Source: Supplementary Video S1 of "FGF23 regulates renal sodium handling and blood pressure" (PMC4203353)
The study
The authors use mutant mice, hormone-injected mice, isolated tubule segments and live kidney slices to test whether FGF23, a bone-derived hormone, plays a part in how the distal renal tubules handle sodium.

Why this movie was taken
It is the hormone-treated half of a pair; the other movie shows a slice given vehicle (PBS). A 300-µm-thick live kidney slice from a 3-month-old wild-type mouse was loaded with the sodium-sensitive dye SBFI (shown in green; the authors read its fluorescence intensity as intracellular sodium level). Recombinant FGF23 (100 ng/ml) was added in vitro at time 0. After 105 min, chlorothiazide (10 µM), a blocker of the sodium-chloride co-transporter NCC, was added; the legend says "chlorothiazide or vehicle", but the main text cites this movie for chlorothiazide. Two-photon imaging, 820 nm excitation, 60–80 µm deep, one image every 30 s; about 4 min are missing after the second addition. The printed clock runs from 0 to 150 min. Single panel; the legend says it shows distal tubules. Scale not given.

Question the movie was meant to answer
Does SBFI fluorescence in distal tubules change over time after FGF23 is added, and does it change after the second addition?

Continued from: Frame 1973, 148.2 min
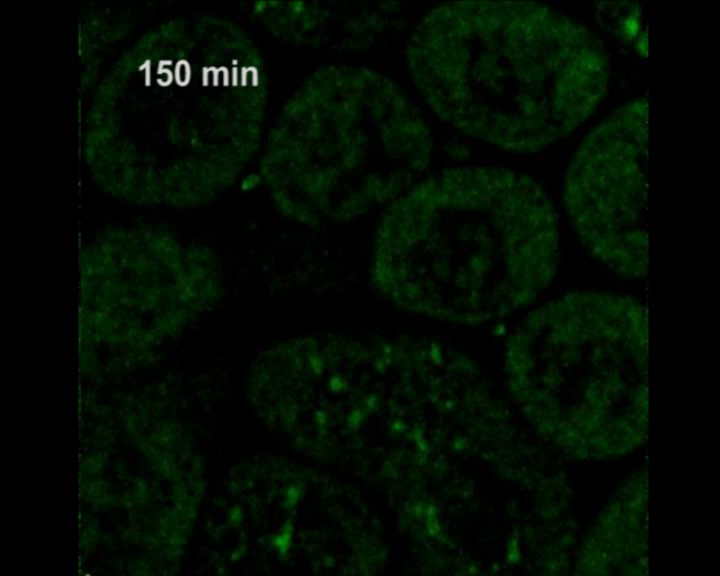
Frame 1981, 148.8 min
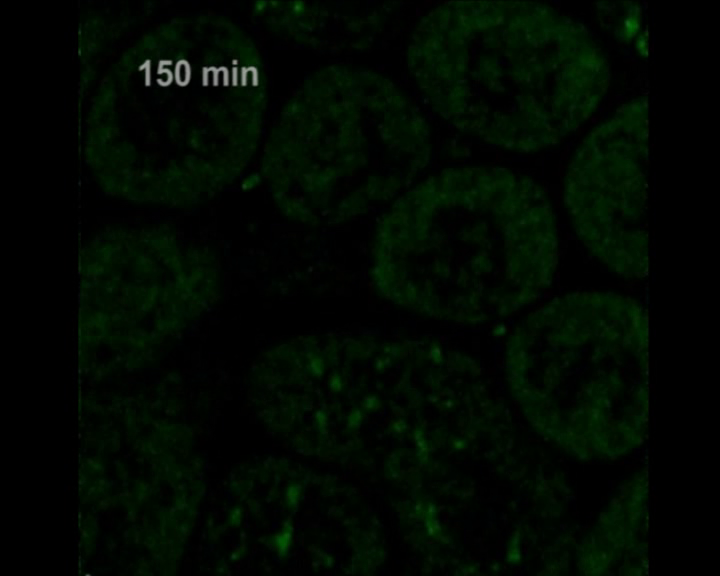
The tubule cells show no sodium change that can be read here, because the movie is fading out. SBFI signal falls within seconds in compact tubules, broad tubules and the small body between two compact tubules, in step with the printed 150 min label, which is already slightly grey as the interval opens. The broad tubules' specks now dim along with the cytosol, as expected if everything is being darkened together; neither sodium export nor dye leak would do that.

The last level before the fade was flat, so settling at a lower sodium level after NCC block remains possible.

Tubule outlines hold their size to the end, so the epithelium still shows no gross swelling about 45 min into chlorothiazide.

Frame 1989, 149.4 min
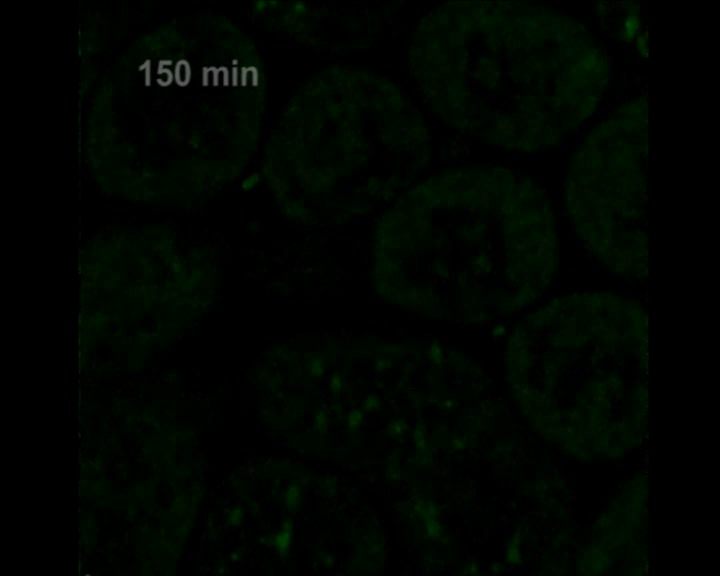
The tubule cells show no readable sodium change, because the fade-out continues: SBFI signal in compact and broad tubules and in the small body between two compact tubules sinks together with the still-printed 150 min label. NCC block could not empty all these structures of sodium within seconds.

The broad tubules' specks dim too, yet they stay visible while the surrounding cytosol nearly vanishes, as expected when a weak signal reaches black first. No leak of dye from the cytosol is needed to explain it.

Tubule outlines keep their size as far as they can be followed, so the epithelium shows no gross swelling. The last usable evidence on cell sodium is still the gradual fall of about a tenth in the compact walls between 112.7 and 129 min; it fits NCC block but does not prove it.

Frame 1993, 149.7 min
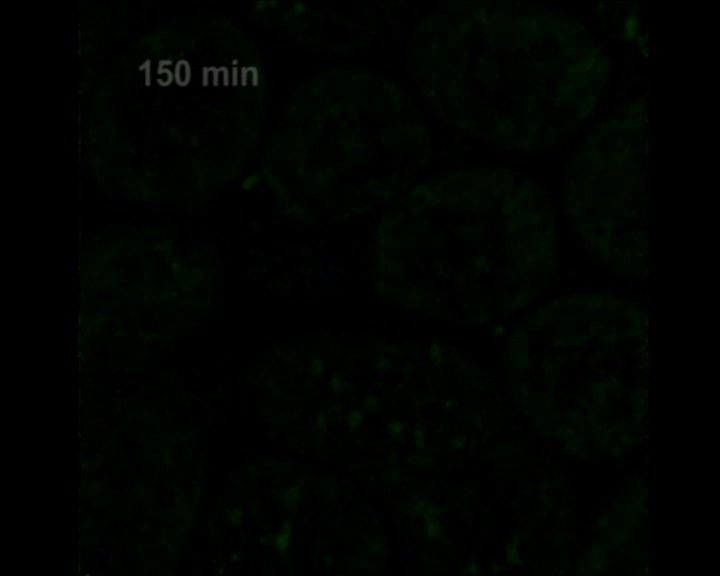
The tubule cells show no sodium change that can be read here, because the fade-out is almost complete: SBFI signal in the compact tubules, the broad tubules and the small body between two compact tubules sinks further along with the 150 min label. The thin epithelial rings and the detail around the lumens become patchy and partly vanish, but this is faint signal reaching black, not cells losing dye or coming apart. The outlines that can still be traced keep their position and size.

The answer about the tubules therefore rests on the earlier frames: a slow, steady, shared rise after FGF23, by about half between 38 and 112 min, and a gradual fall of about a tenth after chlorothiazide. Both fit a hormone that increases sodium entry through NCC, with the Na⁺/K⁺-ATPase lowering cell sodium once that entry is blocked. Changes in image background, focal shifts, the join across the missing minutes and uncertain tubule identity keep this from being proof without the vehicle slice.

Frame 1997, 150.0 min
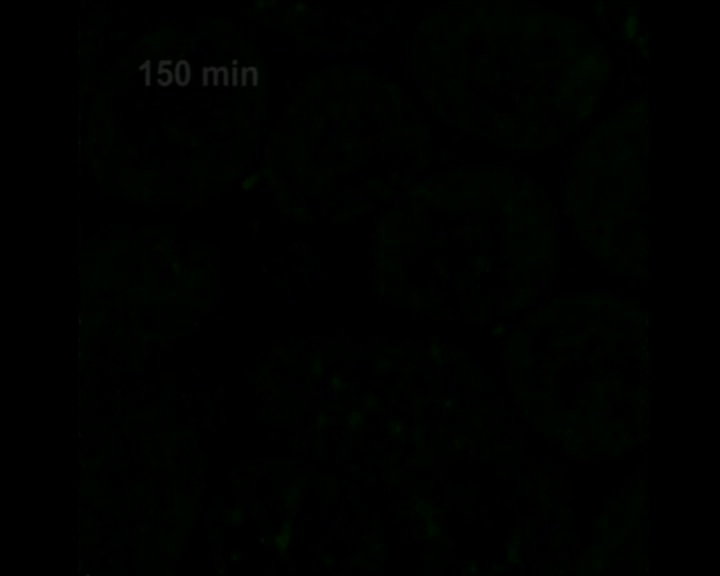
The tubule cells show no readable sodium change, because the fade-out has nearly reached black: the SBFI signal in compact and broad tubules sinks with the 150 min label. The diffuse epithelial walls are almost lost, while the small body between two compact tubules and the broad tubules' specks remain faintly visible because they were brighter to begin with, not because they hold on to sodium or dye longer. These landmarks keep their places, so the tissue makes no visible late shift.

My last summary should have repeated one condition: it holds only if brighter SBFI means more cell sodium, as the authors read it. If the dye instead dims when it binds sodium, as often reported near this two-photon wavelength, the slow rise and later fall would point the opposite way. A sodium calibration in these cells, alongside the vehicle slice, would settle that.

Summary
Distal tubule cells take up sodium from the lumen, partly through NCC, and export it through the basolateral Na⁺/K⁺-ATPase, so cell sodium reflects the balance between the two. Read as the authors do, with brighter SBFI meaning more sodium, the cells showed no clear change for about 20 min after FGF23, then possibly a slow gain before the optical plane jumped near 37 min. In the new plane, tubule walls brightened almost in a straight line, by about half between 38 and 112 min, with no plateau, while the darkest gaps barely changed. This would fit FGF23 gradually raising NCC activity faster than pumping could compensate, though the movie shows neither step.

The abrupt drop at 112.7 min took nearly the same amount from bright and dim tubules alike and blackened the gaps, so it is probably a darker image background after the missing minutes. Within the new recording, compact walls then declined by about a tenth to 129 min. Further drops at 130 and 145 min, and a brief dip at 137 min, again struck all tubules equally and are probably not sodium. The earliest and final darkness is movie fading. Times follow frame position and are approximate.

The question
Yes for a change over time after FGF23; only weakly for the second addition. The steady rise from 38 to 112 min in one fairly stable plane is the best evidence. In the companion vehicle slice, tubules rose only 0–6% over a comparable unbroken stretch (about 50–100 min), so the rise is not simply what any slice does. After chlorothiazide, only the gradual fall from 112.7 to 129 min is safe. Brightness at 102.7 and 144.0 min cannot be compared, because the background level changed in between. The vehicle slice showed no fall after its own second addition.

The causes are less certain. There is one slice per condition, and gain drift, focal shifts, bleaching or dye leak could contribute. SBFI excited at 800 nm dims when sodium rises in neurons (PMC5329072), so its direction at 820 nm needs a sodium calibration here. FGF23 without chlorothiazide is also needed.

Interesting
Specks in the broader tubules stand out more from 68 to 107 min, before any chlorothiazide effect, and a little more by 127 min. Cells may be moving SBFI into lysosomes or accumulating autofluorescent vesicles. In living kidney, autofluorescence helps mark proximal tubules while distal ones lack it (PMC8988037), so these tubules could be proximal although the legend says distal. Fairly sure of the change, unsure of the cause because focus drifts. Test with lysosome and segment markers, unloaded slices and z-stacks.

Compact and broad tubules brighten by similar fractions after FGF23, although NCC is known from distal convoluted cells, yet after chlorothiazide the speckled tubules hardly change while the others dim. The rise may involve other transporters or an artefact, and the fall may be more segment-specific. Fairly sure of the shared rise, less of the uneven fall because brightening specks could mask it. Test by staining the same slice for NCC, and with NCC-knockout slices.

Small bodies between tubules become distinct, and one stays bright after chlorothiazide while the walls dim. They could be interstitial or capillary cells, or debris, with different sodium handling. Low confidence, since drift may reveal them. Test with endothelial, pericyte, macrophage and viability markers during volume imaging.

